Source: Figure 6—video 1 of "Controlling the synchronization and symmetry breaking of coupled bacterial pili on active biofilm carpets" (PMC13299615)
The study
The authors film biofilms of Pseudomonas nitroreducens growing on nematode growth medium (NGM) agar. They study collective movements of the biofilm surface, the part played by bacterial pili, and how conditions such as moisture, temperature and biofilm age affect them, alongside numerical models.

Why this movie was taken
It looks at a naturally growing colony, started from a thin inoculation strip, at a late stage (the linked figure says 3 days after inoculation). No genetic or drug treatment is mentioned for this movie. It is a single-panel time-lapse without a fluorescent marker; the light microscopy, probably oblique illumination, shows surface relief. With oblique light, sharp rising slopes look dark and falling slopes bright. The colours are not explained and may be display colours. The fingered border at the right appears to be the colony's leading edge. The methods give 10 s between images, but no clock or scale bar is printed; the linked figure image is 1 mm × 1 mm, which may not match this field exactly. Many frames are repeats (about 76 distinct of 228).

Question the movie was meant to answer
What surface activity occurs in the colony, and does it differ between regions or directions?

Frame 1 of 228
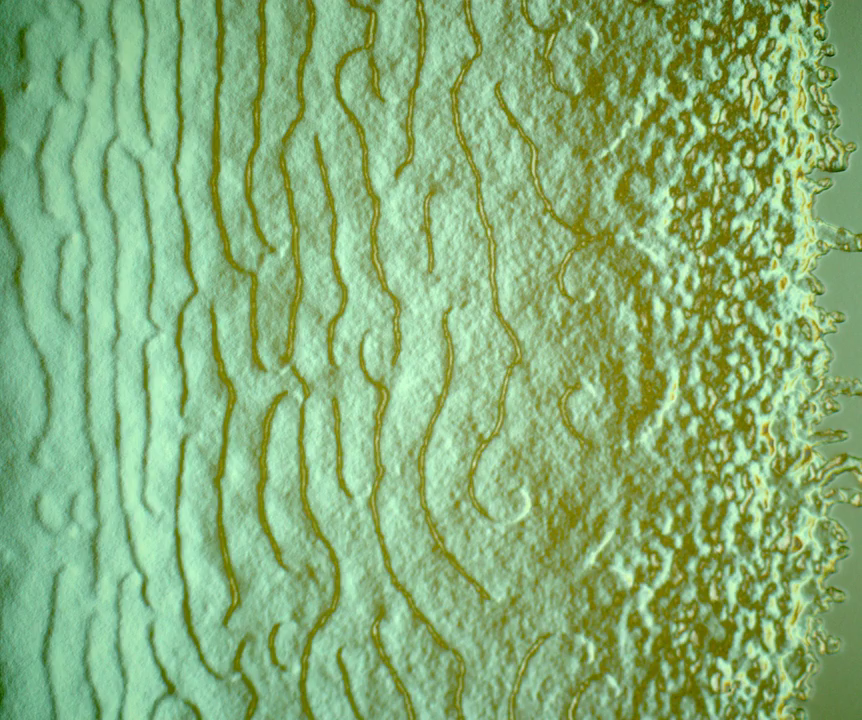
The system is a three-day-old Pseudomonas nitroreducens colony on agar, a dense layer of cells that presumably share a hydrated extracellular matrix. In related pseudomonads, type IV pili extend, attach and retract, pulling cells along surfaces and against one another; if neighbours coordinate that pulling, the colony surface could move collectively. The movie asks whether such activity occurs here, and whether it varies with region or direction.

The colony is already organised into zones. At its margin, cells push out finger-like projections onto bare agar, backed by a rough, clumpy belt with no long-range order. Further inward, the surface carries long, narrow steps running roughly parallel to the edge, more closely spaced and fainter toward the interior. Nearly all appear as dark lines without an equally sharp bright partner, so their steep faces point the same way and their other sides probably slope gently. That asymmetry fits travelling fronts better than symmetric wrinkles buckled by growth, though a single frame cannot show motion. Several steps end freely, and a few curl into hooks, one continuing into a bright arc where the slope faces the opposite way. In excitable media, broken wave ends curl like this, so these tips are worth following.

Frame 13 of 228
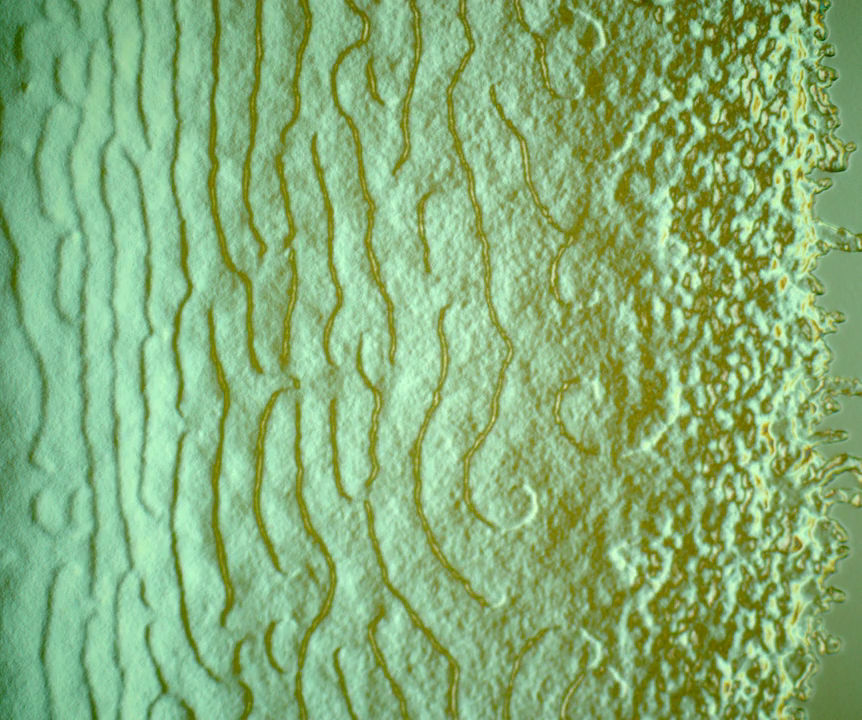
The steps are travelling fronts: over this interval the dark ones shifted inward, away from the colony margin, while the marginal fingers held still, which rules out drift of the whole field. Displacement is clearest in the middle zone and slight among the closely spaced inner steps. If each distinct image is 10 s apart, this took well under a minute, too fast for growth-driven buckling and more consistent with cells contracting or pulling in sequence. Pili are a candidate, but nothing here tests them.

Travel is not only inward. At the large hook, the dark limb moved inward while the bright limb lengthened and moved toward the margin, so the front is spreading both ways around its tip, as a rotating broken wave would. Similar bright arcs grew at the rough belt's inner boundary. Two long steps also broke beside a neighbour's free end, suggesting that fronts interact locally, perhaps because recently active cells need to recover. The rough belt still shows no ordered waves.

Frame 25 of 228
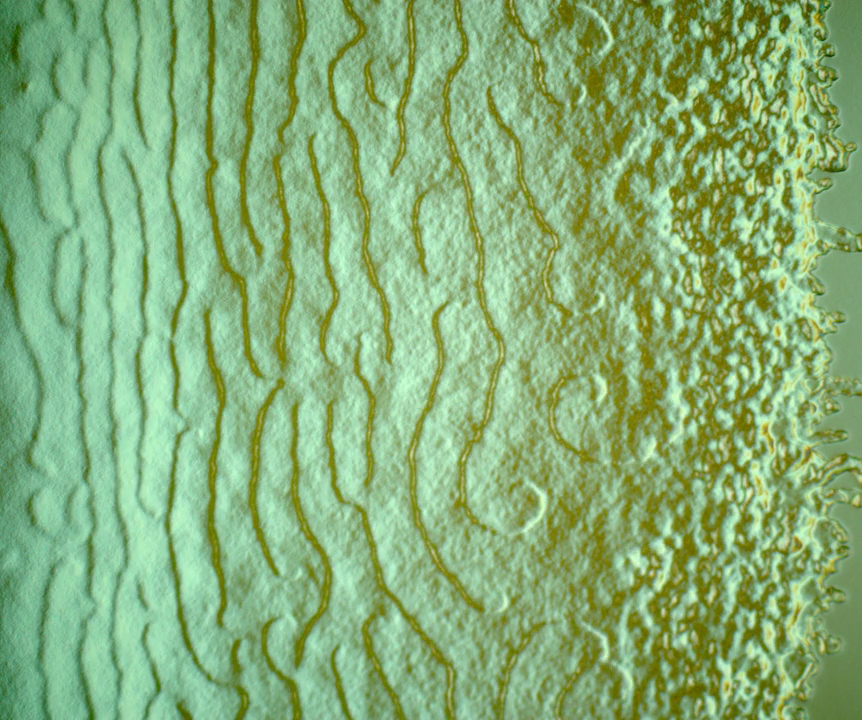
Meeting fronts are reconnecting as the inward wave train advances. In the middle zone, the lower half of a front that had broken by the last note has joined the neighbour whose free end lay beside it, leaving its former upper half as a new free end. Near the lower border, a small hook has likewise lengthened and taken over the continuation of an adjacent front. Closer to the margin, a Y-shaped meeting of two fronts has resolved into one line and the third branch has vanished. So the earlier "breaks" were probably stages in partner exchange. This would fit fronts cancelling where they meet because the cells just behind each are not yet ready to respond again, though recovery is not measured here.

The large hook's bright limb has advanced farther toward the margin. Another bright arc, bordering the rough belt, has faded and fragmented, suggesting that outward waves lose coherence among its disordered cells. The marginal fingers remain essentially still.

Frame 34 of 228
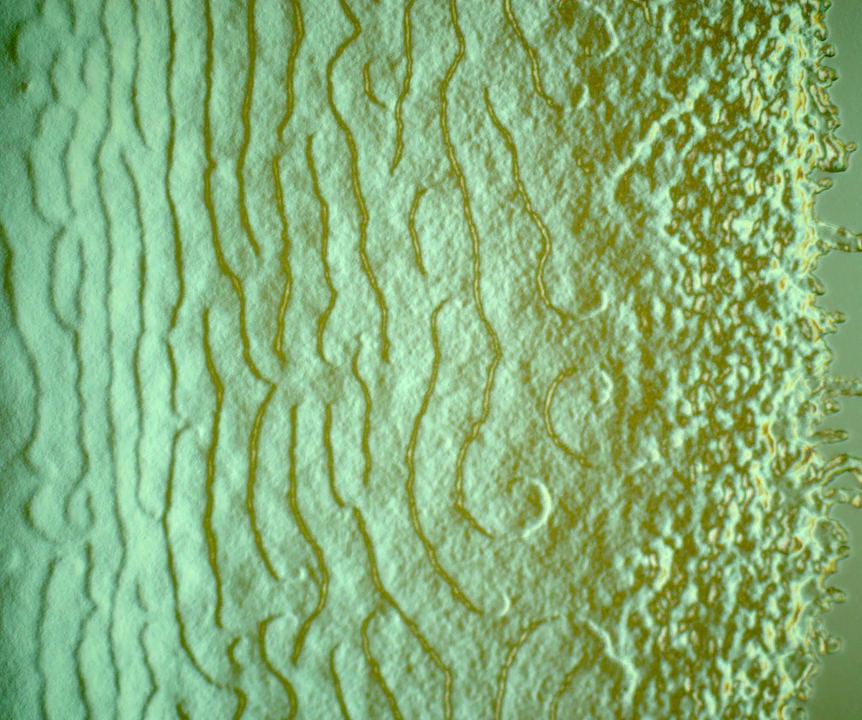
The wave fronts are straightening, joining and curling as the cells keep relaying activity inward. In the front nearest the upper rough belt, the sharp kink lagged behind its neighbouring segments. It has now caught up, advancing roughly twice as far as the straighter fronts and leaving a smooth curve. In other excitable media, lagging concave segments speed up because active regions on both sides stimulate the cells between them; mechanical pulling between neighbours could probably do the same here.

The lower end of this front has joined a small bright arc facing the margin, forming a new hook that resembles the larger one. Deeper in, two fronts have met end to end and now form one line with a cusp, another case of reconnection.

The upper bright band along the rough belt has strengthened and lengthened, so the earlier suggestion that outward waves lose coherence there does not hold everywhere. This band may be an outward front organising previously disordered cells.

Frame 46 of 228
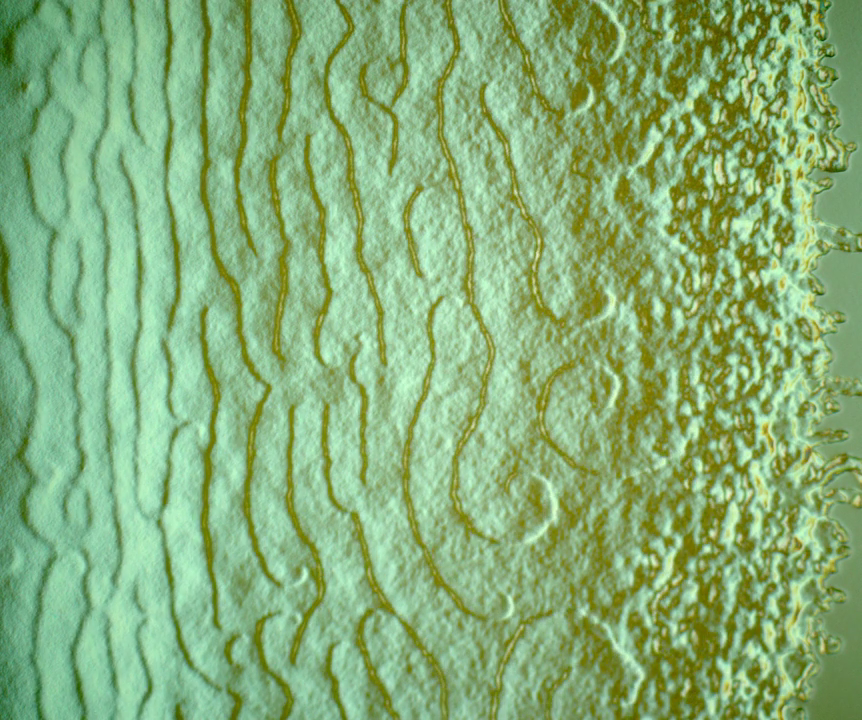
The broken wave ends now look like sources that renew the waves. Inside the large hook, behind its bright limb, a new short dark front has appeared. If the hook is a rotating spiral, this is probably the start of its next inward turn, where cells near the tip have recovered enough to be active again. The loop above it is expanding both ways: its dark limb moved inward while its bright limb lengthened and advanced toward the margin. Cells inside it have therefore been crossed by fronts heading in opposite directions from one place.

Other outward arcs have strengthened beside free ends, including one well inside the colony, so outward activity is not confined to the edge of the rough belt. In the upper middle zone, a small hook's tip has met its neighbour, forming a Y that may precede another partner exchange.

The upper bright band has shortened and fragmented, weakening my suggestion that it was organising the rough belt.

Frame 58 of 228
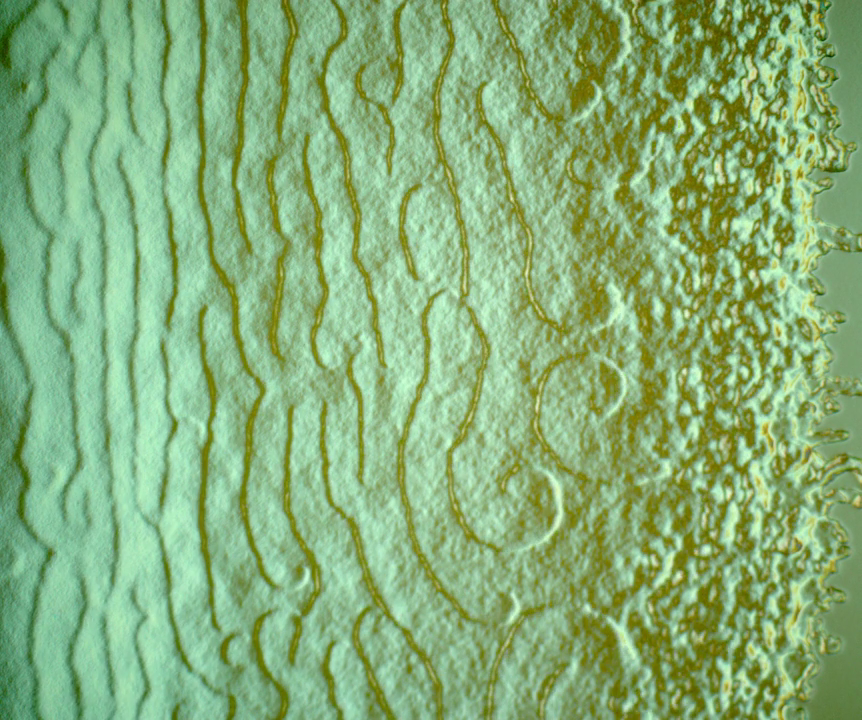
The cells around the large hook now carry a continuous spiral wave. Its margin-facing bright limb has moved outward and lengthened until one end nearly meets the new inner front and the other the older inward front, a single curve winding out from the tip. This supports the idea that the inner front is the next turn, although a full rotation has not been seen. The loop above has also widened on both sides and nearly closed along its upper edge. A dark patch now lies inside it, perhaps another new front starting.

Reconnection continues as curled ends spread into their neighbours. In the middle zone, one hook has arched over to the next front, which has begun to part there. Deeper in, a front has joined the lower part of an adjacent hook, leaving only a faint bright remnant of its tip. Fronts therefore still interact deep in the colony, where they advance slowly. The marginal fingers stay still.

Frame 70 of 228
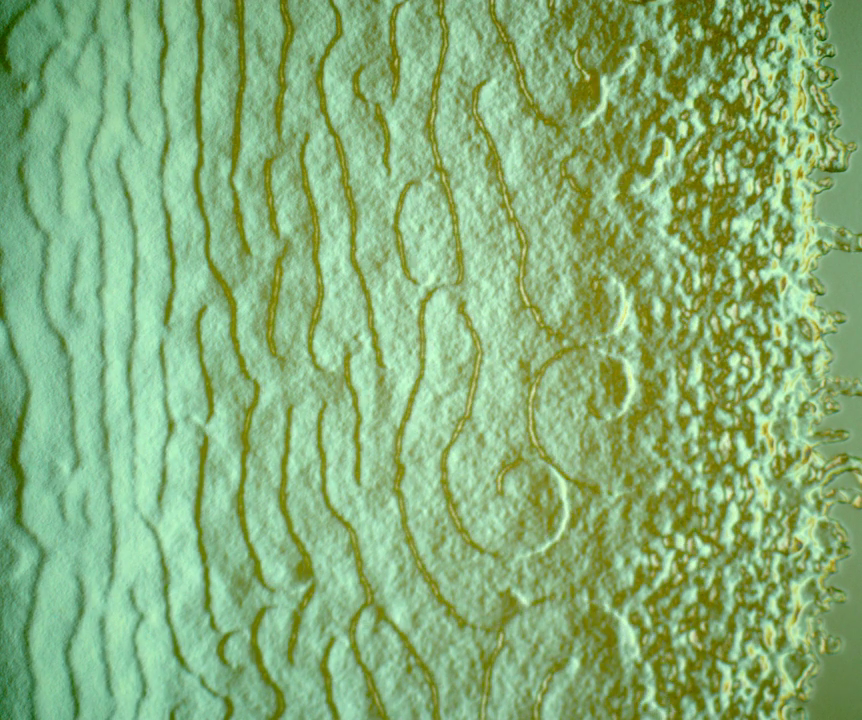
Cells around the large hook are now joined into one rotating front. The inner dark arm has lengthened and meets the outward-moving bright limb without a gap, supporting the spiral reading, although no full turn has been seen. As it expanded, the spiral's outer arm came up against the loop above, while the loop's upper edge met the front beyond it. Neighbouring sources are therefore beginning to compete for the same cells. The dark patch inside the loop has grown as its bright limb advanced, consistent with renewed activity there.

In the middle zone, the exchange noted last time has finished: the upper front now bends into the arched hook, leaving its former lower half with a free end. Deeper in, a small outward crescent met an inward front and abruptly disappeared, leaving a dark patch and a gap. This is the clearest sign so far of head-on cancellation, probably because cells on both sides had just been active and could not relay either front.

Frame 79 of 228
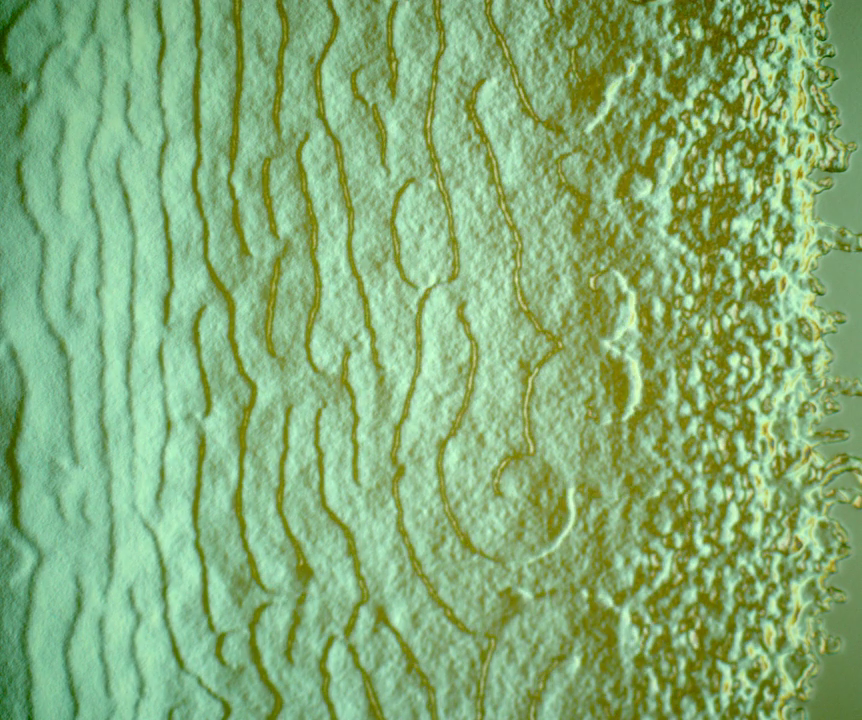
Neighbouring wave sources have collided and fused, so their cells now send shared fronts in both directions. The loop's upper edge cancelled against the front beyond it. The two inward fronts then joined at a cusp, while their margin-facing bright limbs joined into one scalloped outward front. The same happened where the loop met the spiral: the loop's lower edge and the upper part of the spiral's bright limb disappeared together, and the spiral's inner dark arm now continues into the loop's inward front. This supports mutual cancellation followed by reconnection.

The continuous spiral noted last time has therefore been cut, leaving its bright limb with a free upper end. Its curled inner tip survives, so rotation could continue, but no full turn has been seen.

In the middle zone, two fronts have completed an end-to-end join beside a remaining free end. The closely spaced inner fronts advanced only about a third to a half as far as those near the rough belt, so waves slow and crowd together as they travel inward.

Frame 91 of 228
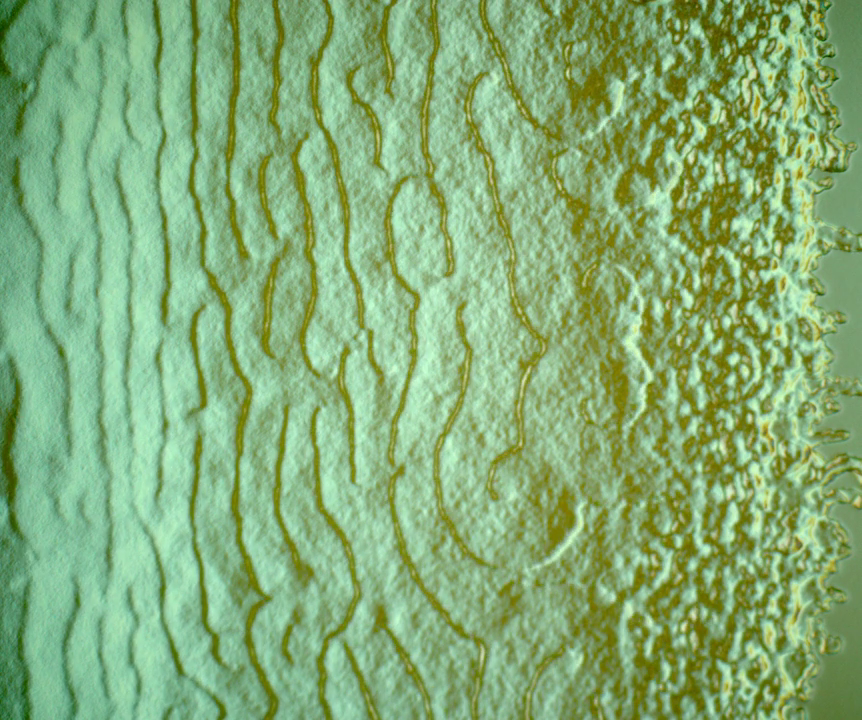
Each meeting between fronts now changes which cells carry the same wave. In the middle zone, the curved inner front lengthened downward until it captured the lower front. The outer front that had been linked to that segment was left with a free end, so the earlier connection was only a stage in another partner exchange. The curve's upper end now meets this same outer front and may sever it next. Nearer the lower border, two more pairs of fronts joined at cusps.

The fused waves are smoothing. The inward cusp advanced about twice as far as its flanks, and the notch in the outward front has nearly filled. This supports faster spread where active cells flank a lagging segment.

A short dark front has emerged at the outward front's upper end, probably a new inward wave. The large spiral's bright limb kept moving toward the margin but shortened at its free upper end, while the inner tip persists without completing a turn.

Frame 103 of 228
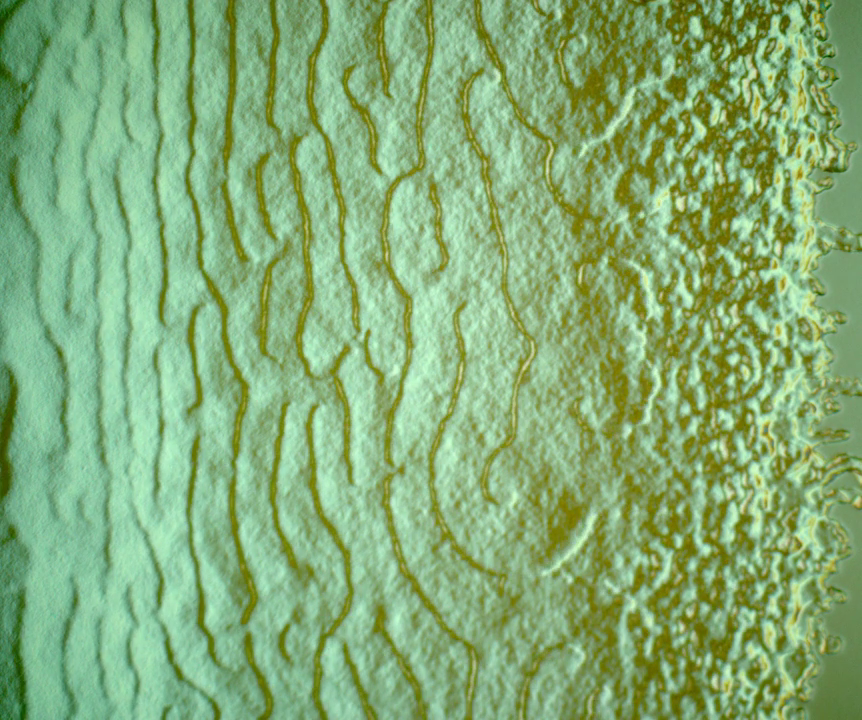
Reconnection keeps rerouting the waves. In the middle zone, the curved inner front has now cut the outer front, as suspected. Its upper end joined the outer front's upper part, making one continuous wave and leaving the severed lower part as an isolated piece with two free ends. That piece still moves inward, so its cells can relay activity without the parent front. Deeper in, two neighbouring fronts have joined across a deep trough, while a cusp near the lower border now shows a narrow gap, so some joins may be temporary.

By the upper rough belt, a long inward front joined the shorter one below it at a cusp. The bright outward arc lengthened to reach this meeting point, then separated, probably another exchange. Behind it, a newer dark front has grown and hooked.

The scalloped outward front moved toward the margin and split near its notch. Ahead of its upper half, a short front is travelling the other way, inward from the rough belt, so the disordered cells also relay activity over short distances. The large spiral's bright limb moved outward too, away from its former inner partner; its tip persists without a full turn.

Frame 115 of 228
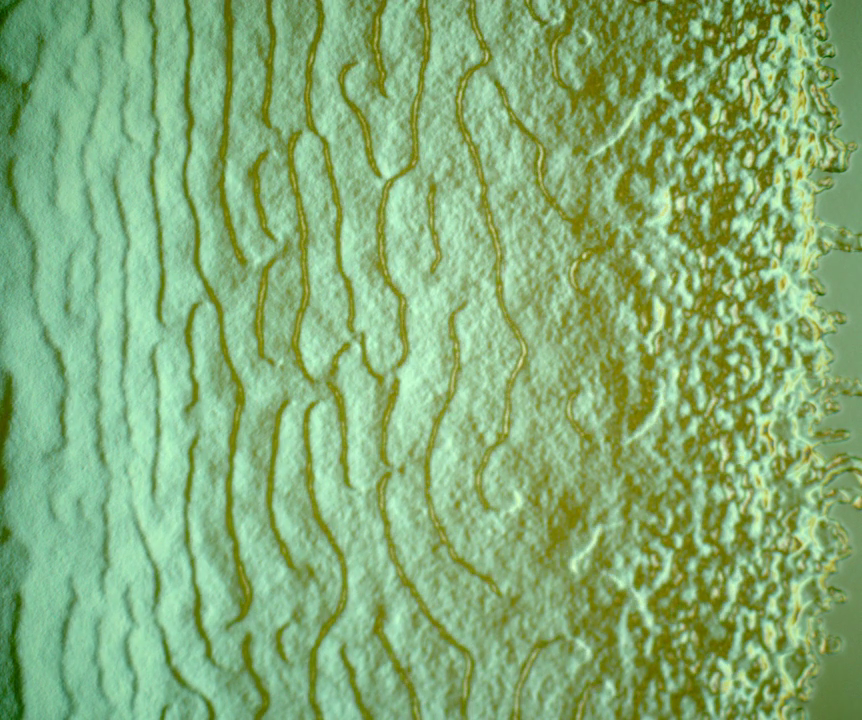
The large spiral is starting another outward wave, which is the best evidence so far that its cells are activated repeatedly. A bright, margin-facing limb has grown at the curled tip of the inner front, while the earlier limb moved farther toward the margin, shortened and broke up. The tip is nearly back in its frame-1 position, so it has almost completed one turn in about 6.3 min, at 10 s per distinct image.

The scalloped outward wave has not simply faded among disordered cells. Its upper half met the short inward front from the rough belt head-on, and both are disappearing where they touched, as expected if each finds only recently active cells ahead.

New sources also seem to be forming beside the rough belt. The dark front behind the scalloped wave has curled into a hook, and a second crescent has sharpened below it, so cells there have probably recovered.

Two more exchanges finished. Near the upper edge, the hooked front captured the upper part of the longer front, whose lower part now has a free end. In the middle zone, a short curved front cut its advancing neighbour in the same way.

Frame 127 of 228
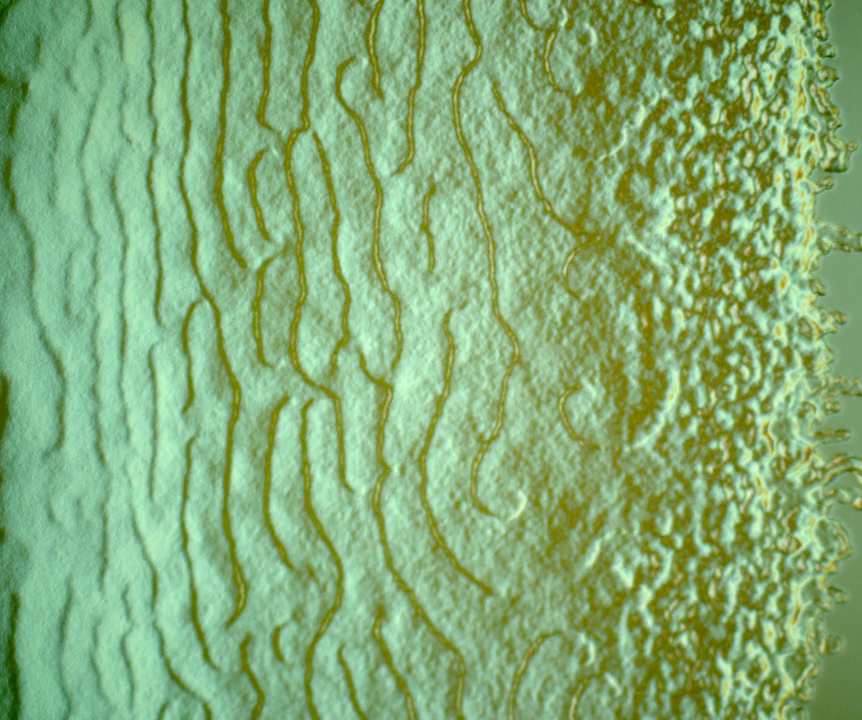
The large spiral has completed a turn: its tip and limbs closely match frame 1 again, about 7 min later at 10 s per distinct image. The other fronts near the rough belt have also returned to their frame-1 arrangement, so cells there fire periodically, and many of the partner exchanges are steps in a repeating cycle. The spiral's new limb advanced slightly as its predecessor faded among the disordered cells.

Next to the rough belt, the inward front has met the young crescent at a cusp, as in the earlier fusion of loop and spiral. A bright outward streak has appeared beyond this meeting point and may be its margin-facing counterpart. The second crescent has gained a bright limb, making it a likelier two-way source, and the outward arc ahead of it lengthened.

Farther in, fronts are being stitched together. In the upper middle zone, the hooked front has taken over the lower part of its longer neighbour, leaving the upper part with a free end. Below, two head-to-tail segments have joined and cast off a short piece, another front has linked to the segment below it, and the narrow gap at the next cusp has closed.

